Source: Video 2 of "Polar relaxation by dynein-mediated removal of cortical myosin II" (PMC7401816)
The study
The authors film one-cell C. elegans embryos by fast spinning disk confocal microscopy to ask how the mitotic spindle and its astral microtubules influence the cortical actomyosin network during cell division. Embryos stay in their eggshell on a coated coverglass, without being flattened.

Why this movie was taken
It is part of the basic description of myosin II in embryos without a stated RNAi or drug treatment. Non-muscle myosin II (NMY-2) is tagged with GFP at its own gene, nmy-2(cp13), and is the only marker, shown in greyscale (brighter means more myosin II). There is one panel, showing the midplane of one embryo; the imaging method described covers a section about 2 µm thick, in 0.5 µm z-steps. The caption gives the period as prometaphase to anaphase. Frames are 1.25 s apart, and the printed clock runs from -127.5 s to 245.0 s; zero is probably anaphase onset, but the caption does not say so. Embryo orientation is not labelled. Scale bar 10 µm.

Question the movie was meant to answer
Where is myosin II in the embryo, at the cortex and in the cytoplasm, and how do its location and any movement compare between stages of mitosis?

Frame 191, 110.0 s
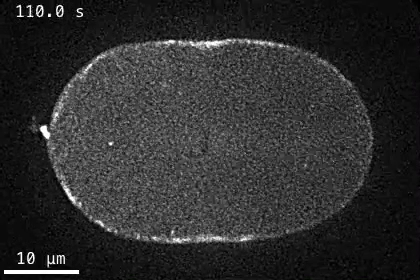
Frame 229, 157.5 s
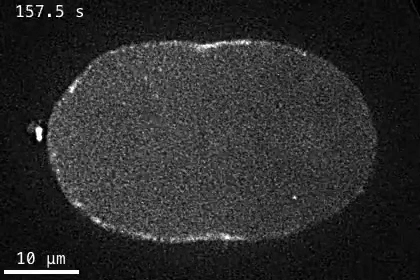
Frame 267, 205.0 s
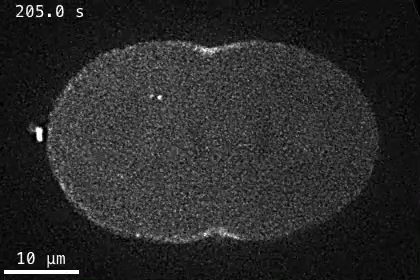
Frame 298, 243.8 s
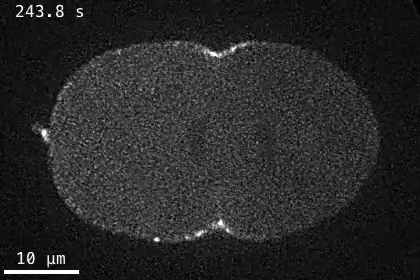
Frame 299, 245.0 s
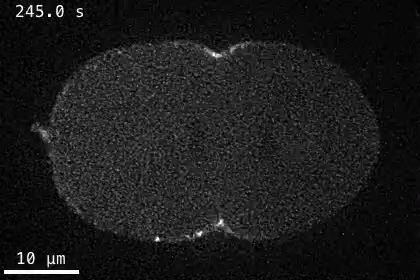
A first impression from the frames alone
The two furrow tips start offset along the long axis and come into register as the ring closes. Seen: at about 170 s the tip on the later flank lies roughly 2 µm more posterior than the tip on the leading flank. By eye the offset falls to about 1.2 µm at 205 s and under 1 µm at 244 s, so the cleavage plane begins tilted and straightens. The notes describe depth differences but not this. A uniform embryo drift cannot produce it because both tips are compared in the same frame. Inference: the ring may realign by unequal flow on the two flanks (inflow was mainly posterior early, and comes from both sides on the deeper flank later), by ring tension flattening a tilted loop, or by following a change in spindle angle.

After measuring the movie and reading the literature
Two furrow tips line up during early ingression
In one dividing worm embryo the myosin-marked tips on the two visible sides of the furrow begin about 2 micrometres out of line along the long axis and come nearly into line within about 70 seconds, but two other measures of the same tips do not show full alignment and other embryos vary.

The decisive tests, a 3D end-on fit of the ring and a clean spindle angle over the whole period, could not be made from this single-plane movie. What follows is one embryo's behaviour and not a cause.

The first dents on the two flanks are not opposite one another. Following the myosin ridge, the lower apex lies about 1.8-2.0 µm posterior of the upper one at 157-179 s, 0.9 µm at 202 s and 0.36 µm at 232 s. Almost all of the change is on the upper, initially deeper flank, whose apex slides 1.5 µm towards the posterior; averaged pictures show it. The embryo axis varies by about half a degree, worth about 0.2 µm, so in-plane rotation cannot account for it.

Contrary measurements keep this at partly confirmed. The cell outline never shows the initial 2 µm offset, although its lower contour is spoiled by haze. The brightest myosin points remain 1.5 µm apart to the end. The early dents are under 0.5 µm deep, and the movie ends with each side about 1.1 µm deep, so 'as the ring closes' is not tested.

Repetition is weak. Of four other measurable movies, one falls clearly (V4, dhc-1(RNAi), 3.2 to 1.4 µm), one stays offset (V3), one starts aligned (V5, lin-5(RNAi)), and one goes from none to 0.9 µm and back to none (V8). Only one of three untreated embryos shows the full pattern. Which flank moves also differs.

The simplest reading is that separate flows place two broad bands at slightly different positions and that they converge as they narrow. Kymographs show separate band movements; the joining is inferred. Three rivals stand: the apex of a very shallow dent is simply poorly defined; the furrow follows a turning spindle, for which angles in this movie and V8 point the right way but are coarse; or the embryo rolls about its long axis.

In the passages, Figs 1 and 5 and the review history that I read, the source paper does not discuss tip register. Other figures, including the relevant Fig. 4D, were not opened. The nearest paper that I opened fits ring position through closure in this cell and describes one side leading and then the other. What is left as new is a small axial offset that shrinks, clear in 2 of 5 measured embryos, main movie included.

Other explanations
1. Shallow-dent shape (about 25%): an apex under 0.5 µm deep reflects where myosin is thick, so an early offset shrinks as the furrow becomes defined, with no plane turning. For: outline and ridge disagree early; V8's lower outline jumps 244, 211, 210, 217 px when shallow. Against: the upper tip keeps sliding after its depth exceeds 0.6 µm.
2. The furrow plane follows the spindle (about 20%, not rejected). Chromosome-set angle +2.9, +3.5, +3.1, +5.5 degrees at frames 251-287, aligning sense, noisy; -3.1 at frame 239. V8 poles turn from -1.8 to +2.1 degrees in the aligning sense, coarse steps. V4's spindle angle was not measured.
3. Roll about the long axis or focal change (about 8%): not excluded. Area and minor axis are nearly constant over frames 235-295 (56,447 to 56,480 px; 109.2 to 108.6 px), but rolling of a round cell would not change them.
4. In-plane rotation or drift (under 2%): excluded.

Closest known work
Nearest opened: PMC6063732 (Khaliullin 2018 eLife, keyword passages only). Same cell; ring position and size are fitted in every z-plane, and the furrow ingresses first from one side and then the other. Differs: asymmetry lies within the division plane; the passages report no tilt along the long axis. Left as new: one embryo's axial offset between flanks and its decline.
PMC12013513 (2025 JCB, opened, keyword passages): leading and lagging furrow edges and anillin; protein levels, not axial register.
PMC11194556 (2024 PNAS, not opened, abstract): the constricting ring rotates the whole cell to correct spindle misalignment; here the embryo axis does not rotate.
PMC5117871 (2016 eLife, not opened): cortical flow aligns actin filaments at furrow onset.
PMC10709429 (2023 Nat Commun, not opened): obstructed flow gives asymmetric ring closure.

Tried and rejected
Lower-flank outline set aside because of haze and a jumping contour; it is still reported as contrary. V3 values in most frames before 53 rejected: the fit ran to the window edge (249.0 px) and the top cortex has two notches. V4 first frames (5.5 and 3.5 µm) not used as the start because the top apex jumped from 119 to 134 px; that embryo is also oddly shaped, with a large round body at the anterior. V8 brightest points are clump-driven: lower more anterior by about 1.3 µm at frames 97-101, then more posterior by 2.1 µm at 105-109, then 0 at 141; late V8 outlines mark the mouth of the furrow. Chromosome angle before frame 251 rejected as noise. My earlier wording that alignment does not need dynein is withdrawn: one RNAi embryo, spindle angle unmeasured.

